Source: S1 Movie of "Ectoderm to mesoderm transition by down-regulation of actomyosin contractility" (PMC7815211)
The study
The authors compare cells from two tissues of the early Xenopus gastrula, ectoderm and mesoderm, as single cells, small groups and explants, and test how Rho/Rock signalling and actomyosin contractility affect their shape, adhesion and movement.

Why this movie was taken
It is part of the basic description of unmanipulated single cells. An ectoderm cell, dissociated from the inner layer of the animal cap, was plated on glass coated with a low level of fibronectin and filmed live by spinning disc confocal microscopy (60x objective). Red: membrane-Cherry, marking the cell membrane. Green: paxillin-YFP, a marker of cell-matrix adhesions. Left: ventral plane, close to the glass; right: maximal z projection of the same cell. The paper notes that yolk platelets can be autofluorescent; they are not labelled in this movie. The file opens with a title card. One frame every 5 min for 50 min per the caption; the clock on the last frame reads 00:47:00. Scale bar 10 µm.

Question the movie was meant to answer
What do the shape, position and paxillin distribution of a single ectoderm cell on fibronectin look like over time?

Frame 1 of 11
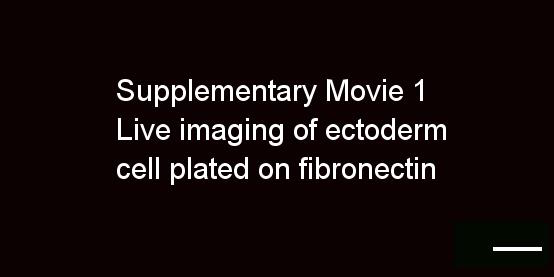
The system is a single inner-layer ectoderm cell from the animal cap of an early Xenopus gastrula, a large, yolk-filled embryonic cell taken away from its neighbours. In the embryo such cells are held together mainly by cadherin contacts, and the deepest ones face the fibronectin matrix that lines the blastocoel roof. Here the cell has only fibronectin on glass to hold. From work on many cell types, integrins bind fibronectin and recruit adaptors such as talin and paxillin, linking the matrix to actin. Rac-driven actin polymerisation pushes the edge outward, while Rho and Rock activate myosin II, which tenses the cortex and pulls on adhesions. Cortical tension favours a round cell and adhesion favours a flat one, so shape reports their balance, though contractility can also strengthen adhesions.

Membrane-Cherry will show the outline and any protrusions, and paxillin-YFP will show whether matrix adhesions assemble at the ventral face or paxillin stays diffuse in the cytoplasm. Comparing the ventral plane with the full projection will tell how much of the cell actually meets the glass. The cell is unmanipulated, so this is baseline behaviour. This opening frame is only the title card, so the cell's starting state cannot yet be judged.

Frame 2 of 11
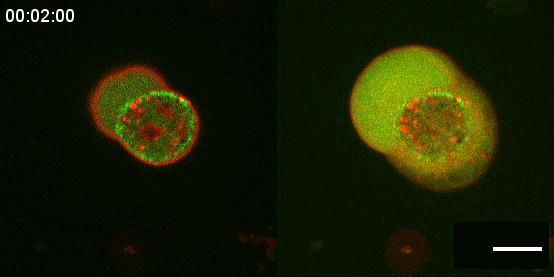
The ectoderm cell stays compact and barely spread, with one large, smooth lobe bulging from its side. This is most likely a bleb: myosin II tension in the cortex raises internal pressure, and cytoplasm inflates the membrane where the cortex weakens or detaches. The lobe has a rounded membrane-Cherry outline and evenly diffuse paxillin-YFP, without the filopodia or ruffles expected of an actin-driven lamella. A single frame cannot show it inflating, and a division or an attached neighbour could look similar.

The cell's ventral outline is smaller than its full projection, so much of it probably overhangs the glass. Paxillin is enriched in a thin, broken ring around the ventral face of the main body, including the border with the lobe, rather than in scattered radial plaques. Adhesion components thus seem concentrated at the rim of a confined contact, possibly under cortical tension. The grains inside the ring may be membrane vesicles or autofluorescent yolk.

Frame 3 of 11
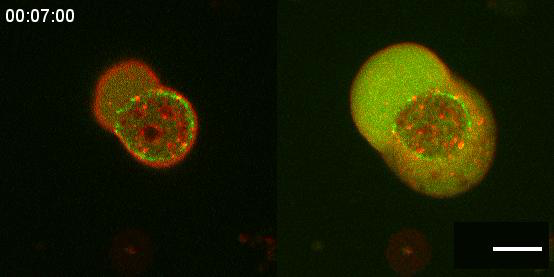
The ectoderm cell has kept its lobe on the same side for five minutes and has barely spread further, so the force balance still favours rounding. The lobe remains smooth, rich in diffuse paxillin and almost free of the grains that crowd the ventral face of the main body. That favours a bleb filled with fluid cytoplasm, with larger organelles held back, over a daughter cell or neighbour, which should carry its own yolk. Many blebs in cultured cells retract within a minute or two, but dissociated amphibian embryonic cells can hold large ones or pass them around the cell. No net circling shows here, though movement between frames would be missed.

Paxillin still lines the rim of the ventral contact, which is at most slightly wider, but its patches have rearranged: the arc away from the lobe is clearer, while gaps remain along the lobe border. The rim adhesions are therefore probably turning over without growing into large plaques. The grains have also shifted, so the cytoplasm above the contact is mobile.

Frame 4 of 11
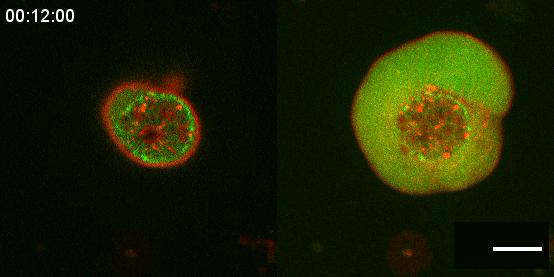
The ectoderm cell has enlarged its bleb around the cell body, while the adhesive base has stayed in place. Clear, paxillin-rich cytoplasm still fills the original side but now spans roughly two-thirds of the circumference instead of about one-third, and the cell's projected area has grown by about a quarter. The bleb ends in a sharp notch on one flank and blends smoothly into the body on the other. The notch may be an advancing front where membrane peels from cortex, as in the "circus movement" known from dissociated amphibian embryonic cells. Its rear has not yet been drawn in, however, so the frames show widening rather than travel, and a new bleb joining the old one within these five minutes would look the same. Either way, a daughter cell or attached neighbour now looks unlikely.

In the ventral plane the old lobe has shrunk to a shallow shoulder beside faint out-of-focus membrane, so the bleb now rides mostly above the glass. Paxillin still outlines the same small contact in broken spots, with no large plaques. Blebbing thus reshapes the upper cell without yet spreading or moving its base.

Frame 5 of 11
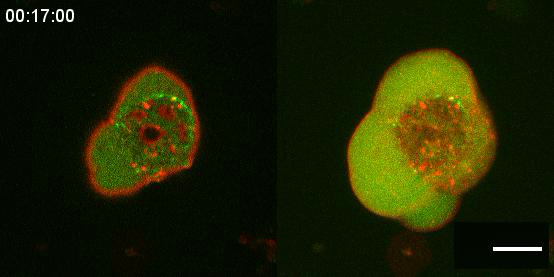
The ectoderm cell is now blebbing at several sites: instead of one broad lobe, it bears a large lobe on the flank that was smoothly rounded, another at its original lobed side, and a smaller one beside the large lobe. Its projected area has not grown, so the bleb cytoplasm has been redistributed rather than added to. The flank that carried the notch has become grainy and evenly contoured, so cortex has probably reformed there and pulled the membrane back. Contractile pressure probably drove cytoplasm into other weak points. A single travelling bleb is now too simple; the broad bleb may have moved on and split, or new blebs may have formed between frames.

Two lobes now reach the ventral plane and enlarge its outline, but they contain only diffuse paxillin, so this is not adhesive spreading. A paxillin arc still marks the old contact rim, now inside the outline where the body meets a lobe, while spots along the opposite rim have largely faded. Adhesions there have probably disassembled, although a small focus shift could also dim them.

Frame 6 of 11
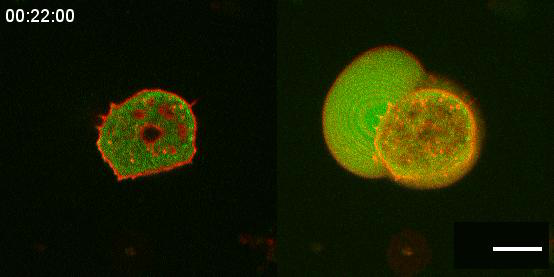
The ectoderm cell has drawn its several lobes into one large bleb and tightened its base. The smaller lobe has gone, and the remaining one overhangs the glass, rich in diffuse paxillin and absent from the ventral plane. Because the whole-cell shape changed within five minutes, cortex probably reformed and retracted some blebs while pressure drove cytoplasm into the weak spot that remained. Fusion of neighbouring blebs is also possible.

The ventral membrane is now sharp and angular, with short spikes along the bleb-facing side and a nearly straight edge between corners. The spikes could be retraction fibres left by the withdrawing lobes or new filopodia; the straight edge suggests membrane under tension between attached points. The base has stayed in place and kept some of the area formerly covered by a lobe, so bleb retraction may leave a little new contact behind. The paxillin arc on the side away from the bleb has dimmed but is still continuous, and now lies directly under the cell edge. The side that kept extra area holds mostly diffuse paxillin, so that part of the contact has no prominent adhesions. The focal plane may have shifted slightly.

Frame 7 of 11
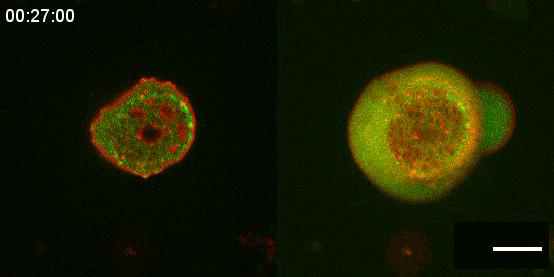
The ectoderm cell has taken its large bleb back into a rounder body and pushed out a smaller one on the opposite flank. A crescent of clear, paxillin-rich cytoplasm remains where the old bleb joined the body, so the bleb has probably been drawn in as cortex reformed and contracted beneath its membrane. Persisting contractile pressure then probably found a new weak spot across the cell. Because the new lobe lies opposite, a separate bleb seems likelier than continuous circling, though rapid travel between frames cannot be excluded.

The base has stayed put and changed shape with little net spreading: its long spikes and straight edge have gone, leaving a finely scalloped edge that tapers toward the old bleb. The paxillin arc near the new bleb has brightened into distinct spots just inside the rim, and a few spots have appeared on the opposite rim, while the new bleb itself stays above the ventral plane. These adhesions have probably strengthened, with some newly assembled. Membrane-ringed pockets in the base hold their positions, which argues against a large focus shift, though a small one could still contribute.

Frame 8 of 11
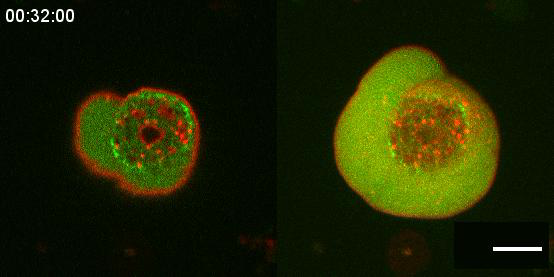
The ectoderm cell has blebbed again on a larger scale. Clear, paxillin-rich cytoplasm now wraps most of the body, ending in a lobe with a sharp notch, while the small bleb of the last frame is no longer distinct. Contractile pressure probably detached membrane over a broad stretch of cortex and drove fluid cytoplasm into it, leaving most grains around the adhesive base. The notch resembles the one seen earlier, so a travelling bleb is plausible, as are several merged ones.

Two lobes reach the ventral plane with hazy edges and only diffuse paxillin, so they probably bulge beside or just above the glass rather than adhere. Paxillin spots now line the base where it meets the side lobe, as well as the opposite rim, probably marking reassembled adhesions at the true contact edge. They lie well inside the tapered extension of the last frame, so the new contact I suggested retracting blebs might leave behind was probably not held. The central pocket has stayed put, indicating an anchored base.

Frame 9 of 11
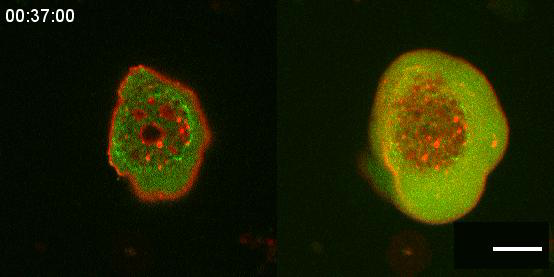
The ectoderm cell has shifted its clear, paxillin-rich cytoplasm around the body. The flank that was broadly blebbed is drawn in and grainy again, while the opposite flank has swollen up to a new notch beside a remaining lobe. The bleb front has probably continued in the direction its notch faced, peeling membrane ahead while cortex reformed and contracted behind. This strengthens the case for circus movement, though separate blebs could give the same picture. A faint extra lobe on the retracted flank may be a brief bleb caught in only part of the z-stack.

At the ventral plane, the side lobe has withdrawn and left an uneven, beaded edge with tiny spikes, as after the earlier withdrawal, which favours retraction fibres over new exploratory filopodia. At the far end, where a lobe overhung five minutes ago, the base now reaches about 4 µm farther as a sharp-edged taper containing grains but no paxillin plaques. The receding bleb has probably again left a thin, weak contact behind. The paxillin arc facing the swollen flank persists inside the outline, while spots on the retracted side are weaker, so adhesions are probably still remodelling. The central pocket has hardly moved: cytoplasm circulates, but the cell does not travel.

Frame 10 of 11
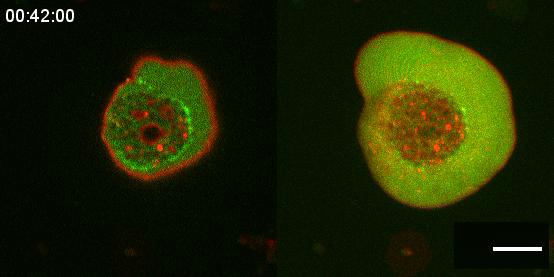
The ectoderm cell has extended its bleb over the far end of the body, but in the opposite sense to the previous shift. Clear, paxillin-rich cytoplasm now runs from the flank that was already swollen back across the formerly grainy far end to a sharp new notch, while the side lobe of the last frame has merged into a smooth contour and its old notch has gone. One abrupt end and one gradual end again suggest an advancing front, with membrane probably peeling from cortex at the notch. If so, the front has reversed its sense of travel; a new bleb that opened at the far end and fused with the swollen flank would explain the frame equally well. Steady circling in one direction is therefore not supported.

The base does not follow. At the ventral plane, bulges enlarge the outline beyond a sharper paxillin arc, but hold only diffuse paxillin, and the central pocket stays put. A hazy lobe now covers the far-end taper. Paxillin also lines the rim where the lobe withdrew and spots the border near the new notch. Rim adhesions have probably strengthened or reassembled, anchoring a small contact while blebs form above it.

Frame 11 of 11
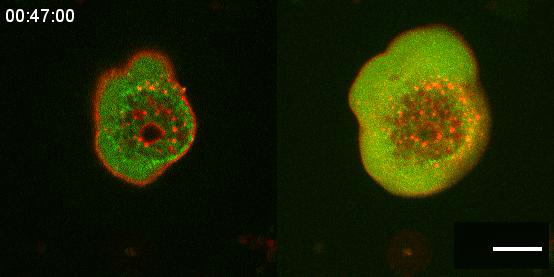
The ectoderm cell has shifted its blebbing on to the flank just beyond the last notch, which was grainy and is now filled with clear, paxillin-rich cytoplasm. The opposite flank, broadly swollen five minutes ago, is drawn in and lined with grains, so cortex has probably reformed and contracted there. This fits continued travel in the direction the last notch faced, but the clear region is now split into several lobes, so the front may have divided or new blebs may have joined it.

At the ventral plane, the retracted flank has a sharp membrane close to the body with a small bead, perhaps a retraction remnant. Its paxillin arc has dimmed toward the far end but stays bright and continuous along the lower half of that rim, now right beneath the membrane, while the newly bulged side holds mainly diffuse paxillin. The rim adhesions thus remain changeable, yet the central pocket is still in place. Over the movie the pocket shifts by less than 1 µm while the cell blebs persistently, without lasting spreading, large plaques or net migration. High contractility is a likely cause, but this movie does not test it.

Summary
The ectoderm cell behaves as a pressurised, persistently blebbing body on a small adhesive base. Cortical myosin II tension probably drives fluid cytoplasm into places where membrane leaves the cortex, and reforming cortex then pulls it back. At 2–7 min the cell holds one large lobe, which by 12 min has widened to about two-thirds of the circumference and ends in a notch. It becomes several lobes at 17 min, one large overhanging bleb at 22 min, and a smaller bleb on the opposite flank at 27 min. From 32 to 47 min, broad, clear, paxillin-rich regions shift around the body: from 32 to 37 min in the sense the notch faces, then from 37 to 47 min in the opposite sense. This recalls the circus movement known in dissociated amphibian embryonic cells, but the reversal argues against steady circling. Five-minute sampling cannot separate a travelling front from new or fusing blebs; in the paper's bright-field movie, control ectoderm blebs often change sides within 2.5 min. Meanwhile paxillin forms a broken, changing ring at the contact rim, weakest around 22 min, though an arc persists on one side throughout. The base changes outline but stays in place.

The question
A single ectoderm cell on fibronectin stays rounded, barely spread and blebbing, and makes no net migration in 45 minutes; a landmark in its base shifts by less than 1 µm. Its ventral outline is smaller than its full projection in every frame, at about 40–60% of the area, even though lobes reaching the plane inflate it. Paxillin is mostly diffuse, filling the blebs, with small spots and arcs near the contact rim; large radial plaques never appear, unlike in the mesoderm cell of the companion movie. Animal cap cells are known to attach to fibronectin but to spread and migrate on it after activin treatment (PMC2871791). The movie answers the descriptive question clearly for shape and position, but only partly for paxillin, because small focus shifts could change rim brightness and the ventral plane includes hanging lobes. It shows one cell, and does not itself test contractility. In the companion movie, a Rock-inhibited ectoderm cell starts rounded and lobed but spreads within about 10 minutes and gains vinculin-rich spots, which supports Rock-dependent contractility as the cause.

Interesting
First, a membrane-ringed, paxillin-poor pocket about 4 µm across stays at nearly the same place in the base from 2 to 47 min while blebs move around it, and smaller paxillin-poor pockets nearby also hold their positions. They could be unadhered membrane invaginations, anchored vacuoles or yolk platelets. I am confident of their persistence, not their identity. Interference reflection or TIRF imaging with an extracellular dye would show whether they open to the glass.

Second, grains mostly stay out of the blebs, which fill with clear cytoplasm. A cortical or cytoskeletal mesh may sieve organelles. The segregation is clear, its cause uncertain. Labelling actin, keratin and yolk, then disrupting each network, would test this.

Third, short spikes, beads or sharp-edged tapers edge the base where lobes withdrew (22, 27 and 37 min), suggesting that blebs briefly touch the matrix and leave weak contacts and retraction fibres that do not last. My confidence is moderate, since filopodia are possible. Imaging every few seconds with actin and integrin markers would separate them.

